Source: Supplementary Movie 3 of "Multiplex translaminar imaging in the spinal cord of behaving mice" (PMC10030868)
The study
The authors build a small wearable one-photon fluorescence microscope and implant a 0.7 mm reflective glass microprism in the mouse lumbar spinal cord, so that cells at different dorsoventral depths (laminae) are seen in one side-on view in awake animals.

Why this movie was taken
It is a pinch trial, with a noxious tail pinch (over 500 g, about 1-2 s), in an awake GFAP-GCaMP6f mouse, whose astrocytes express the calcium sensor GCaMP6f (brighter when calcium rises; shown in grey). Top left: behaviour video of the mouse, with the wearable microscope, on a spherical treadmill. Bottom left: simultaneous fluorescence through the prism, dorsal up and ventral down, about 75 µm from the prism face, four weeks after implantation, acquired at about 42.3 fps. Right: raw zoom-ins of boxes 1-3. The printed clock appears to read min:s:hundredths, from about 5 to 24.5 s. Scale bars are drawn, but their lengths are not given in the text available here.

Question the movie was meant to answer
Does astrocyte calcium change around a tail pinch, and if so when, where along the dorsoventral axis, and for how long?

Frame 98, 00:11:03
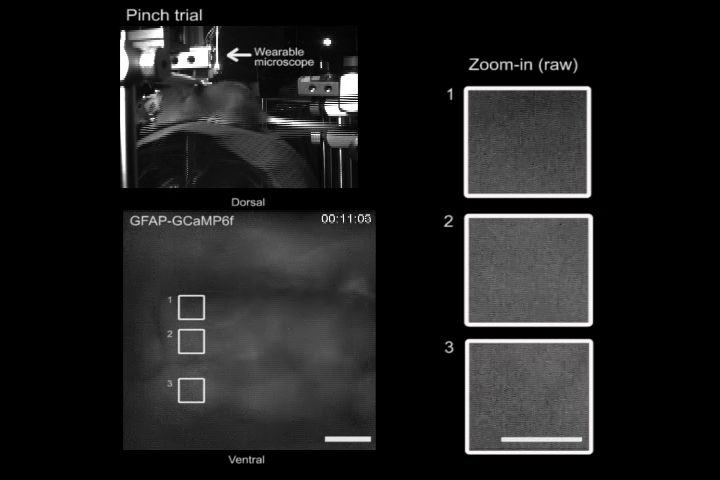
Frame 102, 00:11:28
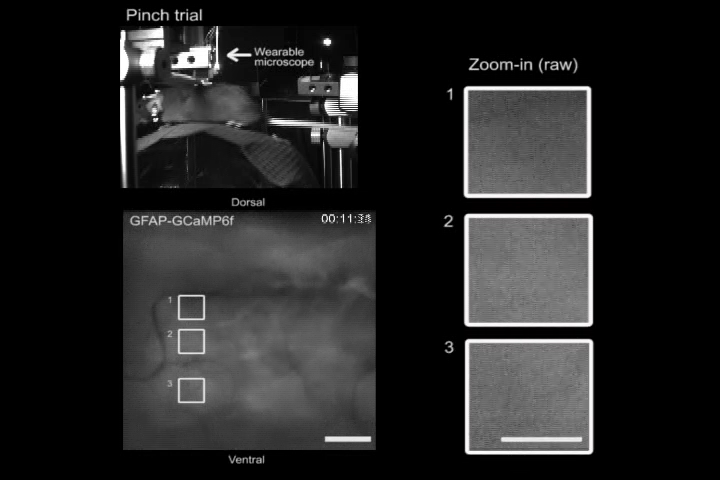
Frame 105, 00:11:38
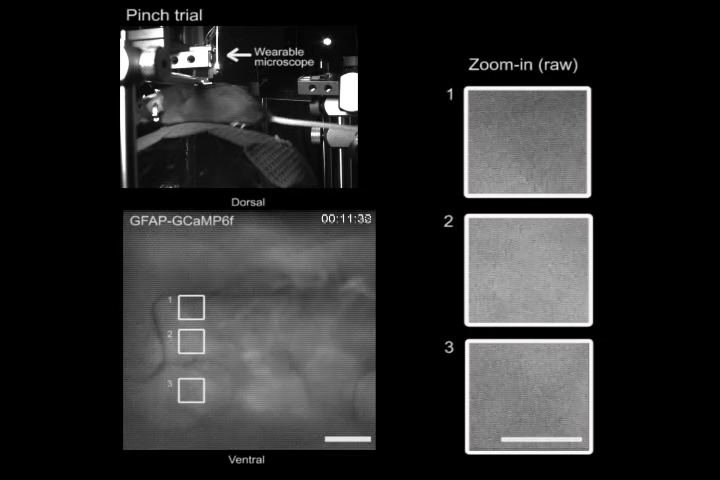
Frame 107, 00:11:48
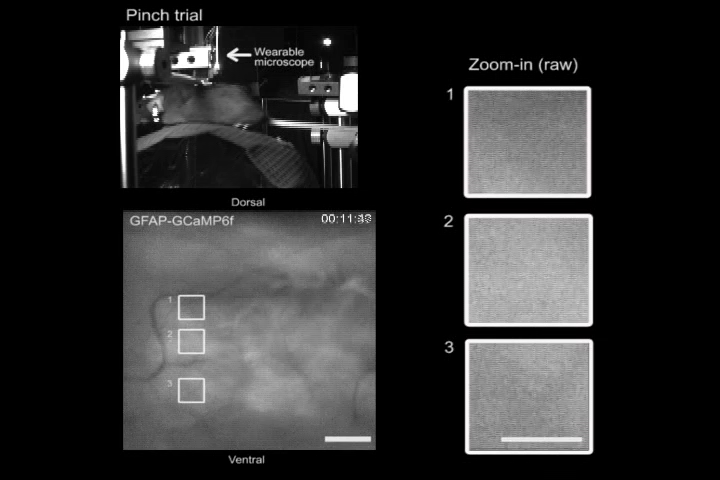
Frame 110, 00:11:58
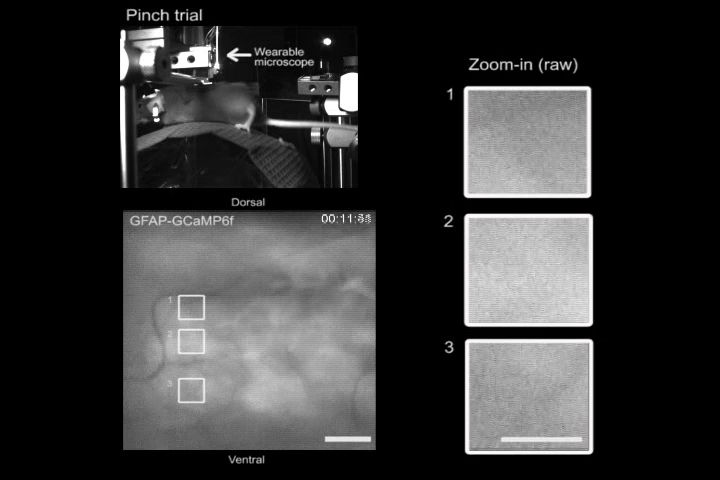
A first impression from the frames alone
Dorsal gain excess after the pinch is missing from the small movement-associated rise. Measured in the notes: after the pinch the proportional rise is steeply graded (about 3.3-fold in box 1, 2.5-fold in box 2, 1.7-fold in box 3), but the late rise near 23.7 s is about 12% in all three boxes. If box 1's large proportional rise came only from its dark, vessel-shadowed baseline, a similar gradient would be expected in the small event. Inference: strong or noxious drive may recruit superficial astrocytes disproportionately while mild arousal or movement drives all depths alike. Alternatives are non-linear GCaMP6f, noise in so small a rise, display scaling, or blood-volume changes near the horizontal vessel. This is one event of each kind.

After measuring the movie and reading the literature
Small late astrocyte rise sits somewhat deeper
In this one mouse, a tiny brightening of spinal astrocytes about ten seconds after a painful tail pinch was spread slightly deeper than the pinch response itself, which resembles the pinch-versus-movement difference the authors already report and does not show that stronger stimuli recruit upper astrocytes preferentially.

What cannot be settled comes first: there is one pinch and one late rise in one mouse, no calcium-independent channel, and the display is rescaled.

The first reader saw a steep dorsal-to-deep gradient after the pinch and an equal proportional rise ten seconds later. The numbers are right: about 3.1-3.3, 2.3-2.5 and 1.7-fold, then 15, 12 and 14%. They are not calcium amplitudes. The display rises 2.7-fold where the paper plots about 0.5 dF/F; a plausible offset gives 0.56, 0.56 and 0.39, removing box 1's excess over box 2.

The sound part of the argument is that baseline cancels when two events are compared in the same boxes. Box 1 over box 3 is 1.28 for the pinch and 0.74 for the late rise; 4 of 4 brightness bins agree, and 8 of 8 baseline/region choices put the late event below the pinch. The gap is fragile: an unconstrained decay gives 0.95 against 1.09 in wide strips, and 6 of 6 preceding windows were decaying more dorsally. Mild deep weighting is therefore likely, not proven.

The reader's cause fares worse. In the running movie of the same mouse, 3 of 4 small events are dorsal-weighted, a large run event matches the pinch, and the largest run peak is deep. Within the pinch, the ratio differs between rise and decay at similar amplitude. Event size does not set the depth pattern.

The authors already give the nearest account: pinch activates upper laminae, running a lower premotor band, and their note on this very movie attributes lower activation to the accompanying brief motor response. The late map resembles the largest run peak more than the pinch (block correlations 0.61 and 0.04; 0.46 and 0.33 per pixel), and a small body movement occurs without running. Against this, the rise starts at or before the movement, the drift before the pinch is also deep-weighted, and the added light is diffuse. I put a weak movement-related deep response at about 50%; decay contamination and optical effects share most of the rest.

A deep-before-superficial sequence was tested and holds in only 4 of 7 events. What is left as new is a sub-threshold event of about 3% in one trial. Repeated fidgets without pinch, in raw two-colour data, would decide it.

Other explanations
1. Strong or noxious drive recruits superficial astrocytes disproportionately while mild drive acts on all depths alike (the reader's inference): about 8%. Seen against: 3 of 4 small Movie 4 events are dorsal-weighted, a large run event (1.27) equals the pinch, and within the pinch the ratio is about 0.85 on the rise (frames 98-102) and about 1.2 on the decay (160-180) at similar amplitude. For: an unconstrained decay baseline makes the late event nearly uniform.
2. Residual dorsal-weighted decay or bleaching under a roughly uniform or optical rise: about 20%. For: 6 of 6 preceding windows decay more dorsally. Against: traces flatten before the rise; the floor-constrained baseline still gives 0.80-0.81.
3. Haemodynamics, axial motion or out-of-focus light: about 20%. For: diffuse increment; smooth dorsal maps reaching into white matter in the opening decay and run event 256. Against: small lateral shift; the late map is not vessel-shaped.
4. Display offset and dark box 1 baseline: explains most of the 3.3/2.5/1.7 steepness and all of box 1's excess over box 2, but cannot change an increment ratio between events.
5. Display gamma or GCaMP6f non-linearity as the sole cause: about 2%; 4 of 4 brightness bins and Movie 4 disagree.
6. Random noise: unlikely, residual SD 0.45-0.6 against 7-9 grey levels.

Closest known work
Nearest, PMC10030868 (opened; source): same mouse and view; pinch upper, movement lower. Left as new: only a sub-threshold, about 3% late event without running, in one trial.
PMC4853475 (opened, passages): dorsal-horn astrocytes show large events to intense but not weak pinch and not to running alone; no depth axis.
PMC8108464 (opened, passages): formalin-evoked superficial astrocyte calcium depends on descending noradrenaline and alpha1A receptors; mechanism not tested here.
PMC8252791 (opened, passages): lamina 1-3 astrocytes in slices differ in density and coupling but have similar somatic calcium signalling; no behaviour, no deep laminae.
PMC7057799 (search abstract only): spinal astrocyte calcium during locomotor-related output in isolated neonatal cord.

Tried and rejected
Percent rises as dF/F: rejected, display offset. Random noise: rejected. Gamma alone: rejected. Lateral drift: 0.4 px or less in tested frames. Size rule: fails in Movie 4. General deep-first sequence: only 4 of 7 events. Movie 4 zoom panels not used for ratios because box 1 clips to zero before about frame 240. Frame-274 blip in box 1 too small to read. NOT rejected: residual decay contamination and out-of-focus or axial effects.

